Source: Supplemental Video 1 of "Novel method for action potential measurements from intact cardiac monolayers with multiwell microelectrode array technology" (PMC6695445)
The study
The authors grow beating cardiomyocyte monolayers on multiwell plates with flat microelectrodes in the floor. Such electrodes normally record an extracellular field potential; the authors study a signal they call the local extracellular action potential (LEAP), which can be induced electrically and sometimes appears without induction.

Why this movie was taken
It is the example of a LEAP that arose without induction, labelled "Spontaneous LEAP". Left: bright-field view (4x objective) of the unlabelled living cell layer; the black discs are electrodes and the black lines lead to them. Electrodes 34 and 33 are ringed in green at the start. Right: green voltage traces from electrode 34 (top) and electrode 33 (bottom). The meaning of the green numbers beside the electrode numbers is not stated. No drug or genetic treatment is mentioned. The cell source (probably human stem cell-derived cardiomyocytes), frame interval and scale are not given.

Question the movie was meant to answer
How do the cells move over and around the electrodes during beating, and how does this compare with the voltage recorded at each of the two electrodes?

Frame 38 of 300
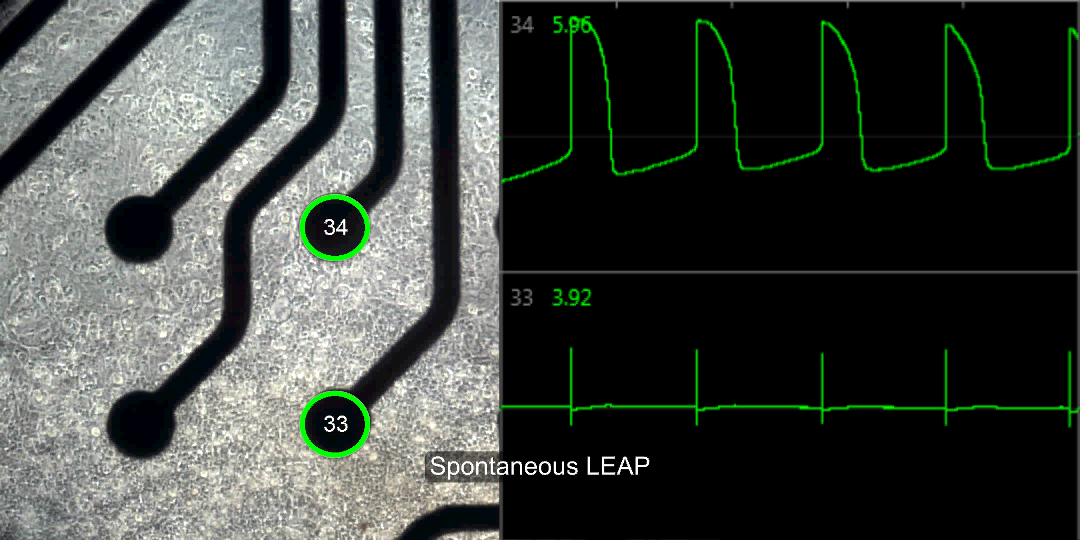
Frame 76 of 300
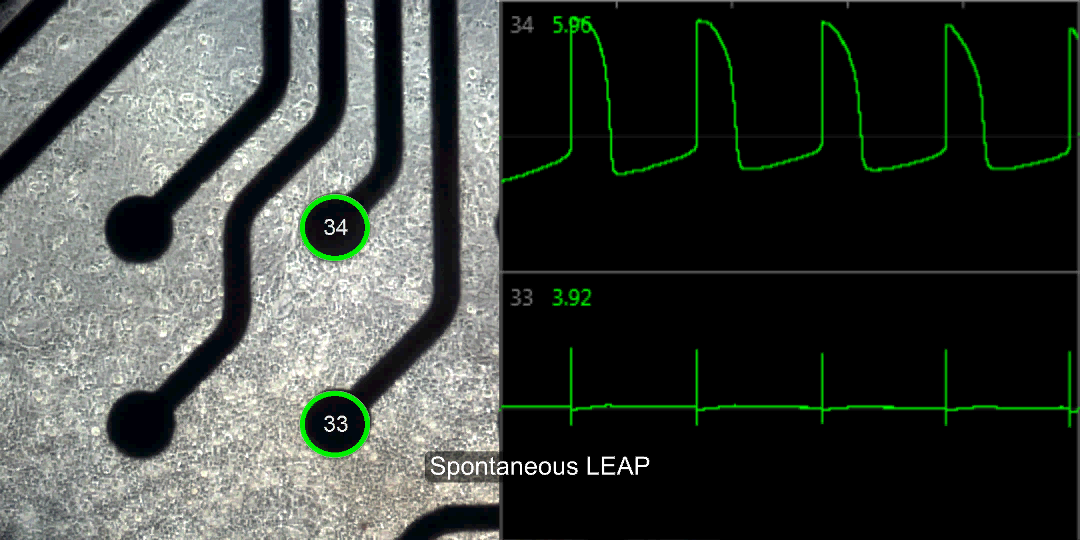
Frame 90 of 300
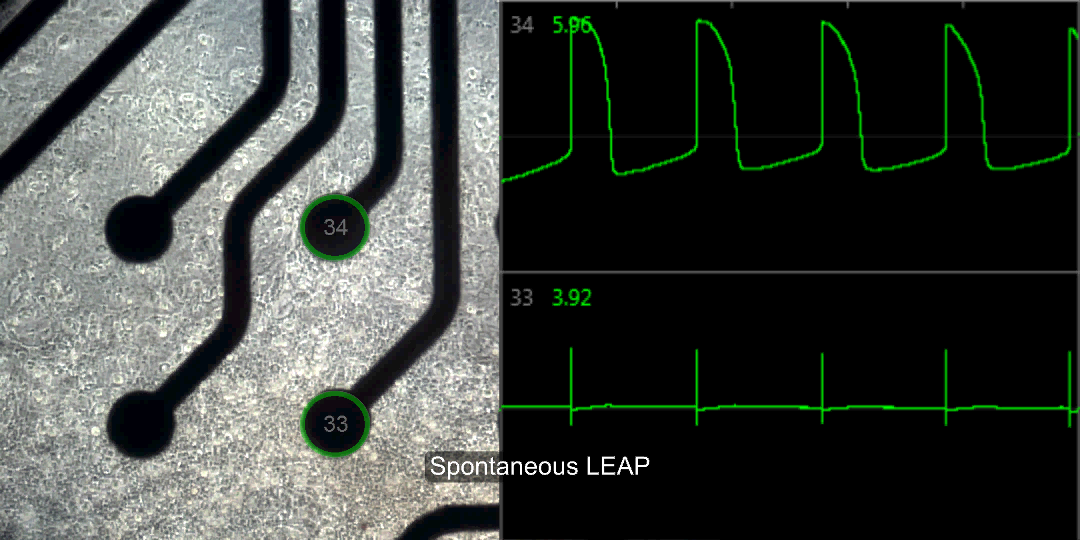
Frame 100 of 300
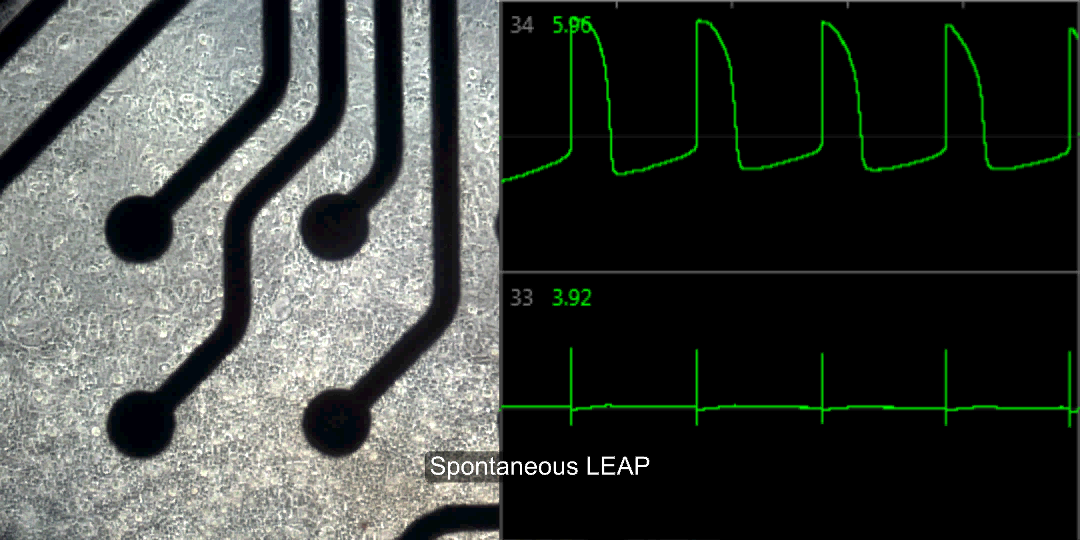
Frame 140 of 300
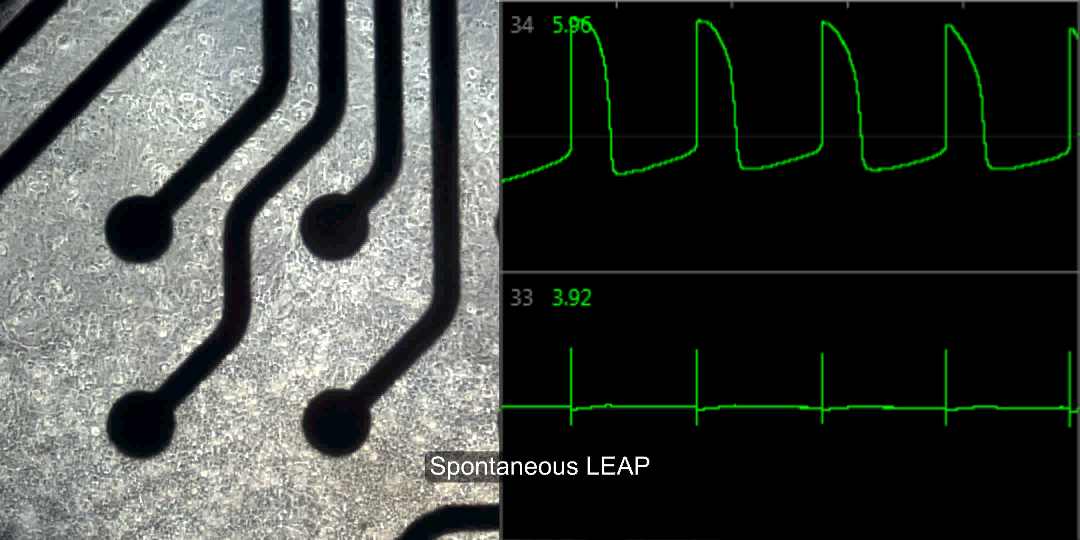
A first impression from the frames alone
The LEAP electrode sits at the centre of a reversible outward pull at every beat. Seen (earlier dense viewing): in all four beats, cells beside 34 move away from the rim on every visible side by up to about a twentieth of an electrode diameter, then return. Cells around 33 move several times less. A shortening patch centred on 34 would draw cells inward, so outward motion implies that the patch over and beside 34 is stretched by stronger shortening farther out, or that the sheet rises there. Inference: a weak, thin, damaged or loosely held patch over the metal could give the mechanical pattern and also the unusual coupling behind a spontaneous LEAP; alternatively, cyclic strain could press or open the membrane. This gives a testable predictor of spontaneous LEAP, but it rests on one electrode pair.

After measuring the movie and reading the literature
Heart cells spread outward around one special electrode
At each of four heartbeats, the cell layer around the one electrode shown recording action-potential-shaped signals spread outward on all sides and returned, while the layer around three other electrodes did not.

What cannot be tested comes first. There is one spontaneous LEAP electrode, no side view, no adhesion stain and no block of contraction, and the voltage panel is a still picture. Cause and mechanism are therefore open.

The motion itself is clear. In 4 of 4 beats, 138-140 of 140 tracked windows around electrode 34 moved outward, averaging about 3.4 px, against 29 of 140 and -0.04 px between two rest periods. None of the three other electrodes in view did this. Displacement is 1.8 px at the rim, peaks at 4.3 px one to two radii farther out and fades to 0.4 px. The tissue expands about 5% along both axes around a point 7 px from the centre of 34; more than 150 px away, no part of the sheet expands even a twentieth as strongly. The spread holds for a plateau and returns fully. The first reader was right about the direction and the contrast with 33, but understated the size and placed the largest motion too close to the rim.

The likeliest reading is a disc of sheet, wider than the metal, stretched by stronger shortening around it. Planar stretch is inferred. A rise of the sheet would look similar, and small sharpness changes do not exclude it. A rigidly pinned disc fits poorly because rim cells move, but a small anchor inside the disc is possible.

The second video only partly agrees. Around electrode 12, beats before induction show a shared shift of about 0.3 px with almost no net radial part. After induction, 3 of 3 beats show outward motion to north and east only, then inward motion on all four sides. So induction is followed by changed local motion, but all-round outward spread occurs at 1 of 2 LEAP electrodes. The inward phase means the tissue shortens, which speaks against a dead patch as a rule. An unlabelled electrode at top right moves as much as 12, and a site with no electrode contracts as strongly as 12 expands. Framing and focus also differ between the clips.

The authors say LEAP involves a visible change in attachment and offer these videos as illustration. Figures 1-4 plot no motion. Stretching of weaker cells by stronger neighbours on rigid floors is known. What remains new is one measured expansion centred on a spontaneous LEAP electrode. Maps around many spontaneous, induced and ordinary electrodes, with side views and with contraction blocked, would decide whether it predicts coupling.

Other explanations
1) Sheet rising or doming near 34, seen as outward motion (about 20%). For: nearly isotropic spread; a 4x objective tolerates height change. Against: sharpness near 34 changes only -3 to +4%, and sectors differ. Not excluded.
2) Strong attachment at the electrode, the authors' account, with the surround pulling away from an anchor (about 15% as the whole cause; compatible with the best one). For: fixed point inside the disc. Against pinning over the whole disc: tissue at the rim moves 1.8 px and radial fits reach zero at 17-19 px, inside the 33 px radius. A small anchor is possible.
3) Ordinary contractile patchiness that happens to fall on 34 (about 10%). For: one spontaneous case; in movie 2 an unlabelled electrode at top right moves as much (+0.34 to +0.40 px early), and a non-electrode site at (340,326) contracts as strongly as 12 expands. Against: precise centring on 34.
4) Drift, overlay or compression (<1%): nulls and still electrodes.
5) Strain causing the LEAP: untested; trace is static.

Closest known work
PMC9299844 (opened, passages) is nearest: human stem-cell-derived heart sheets on rigid floors show patchy multiphasic motion; its model has weaker cells stretched by stronger neighbours, with uneven adhesion, despite uniform action potentials. Same principle; no electrode-centred expansion and no LEAP.
PMC6695445 (source, opened): says LEAP changes attachment visibly; no outward direction or measurement.
PMC7511828 (opened, passages): joint field potential and motion vectors on an electrode array; about pacing and motion order.
PMC5902558 (opened, passages): seal resistance and membrane conductance set coupling; no motion map.
Left as new: one measured outward expansion centred on a spontaneous LEAP electrode, and a changed but different motion at one induced electrode.

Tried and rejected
Drift and compression: rejected by nulls and still electrodes. Focus change: small, not decisive. Motion over the metal: too dark and blocky. Timing against voltage: impossible. First time-course script returned nothing; redone. Whole-frame difference in movie 2 was too weak; principal components gave the beats.
Narrowed after a check: my claim that 12 was nearly still before induction. Its surround then moved about 0.3 px as a shared shift (north out, south in), only the radial mean was near zero. Also against a clean rule: early outward motion at 12 is two-sided only; the top electrode shows motion over its metal after induction but no outward ring; which unlabelled electrodes were induced or had LEAP is not known; the two left electrodes of movie 1 have no trace shown.
Seven literature searches gave no motion map around a LEAP electrode.

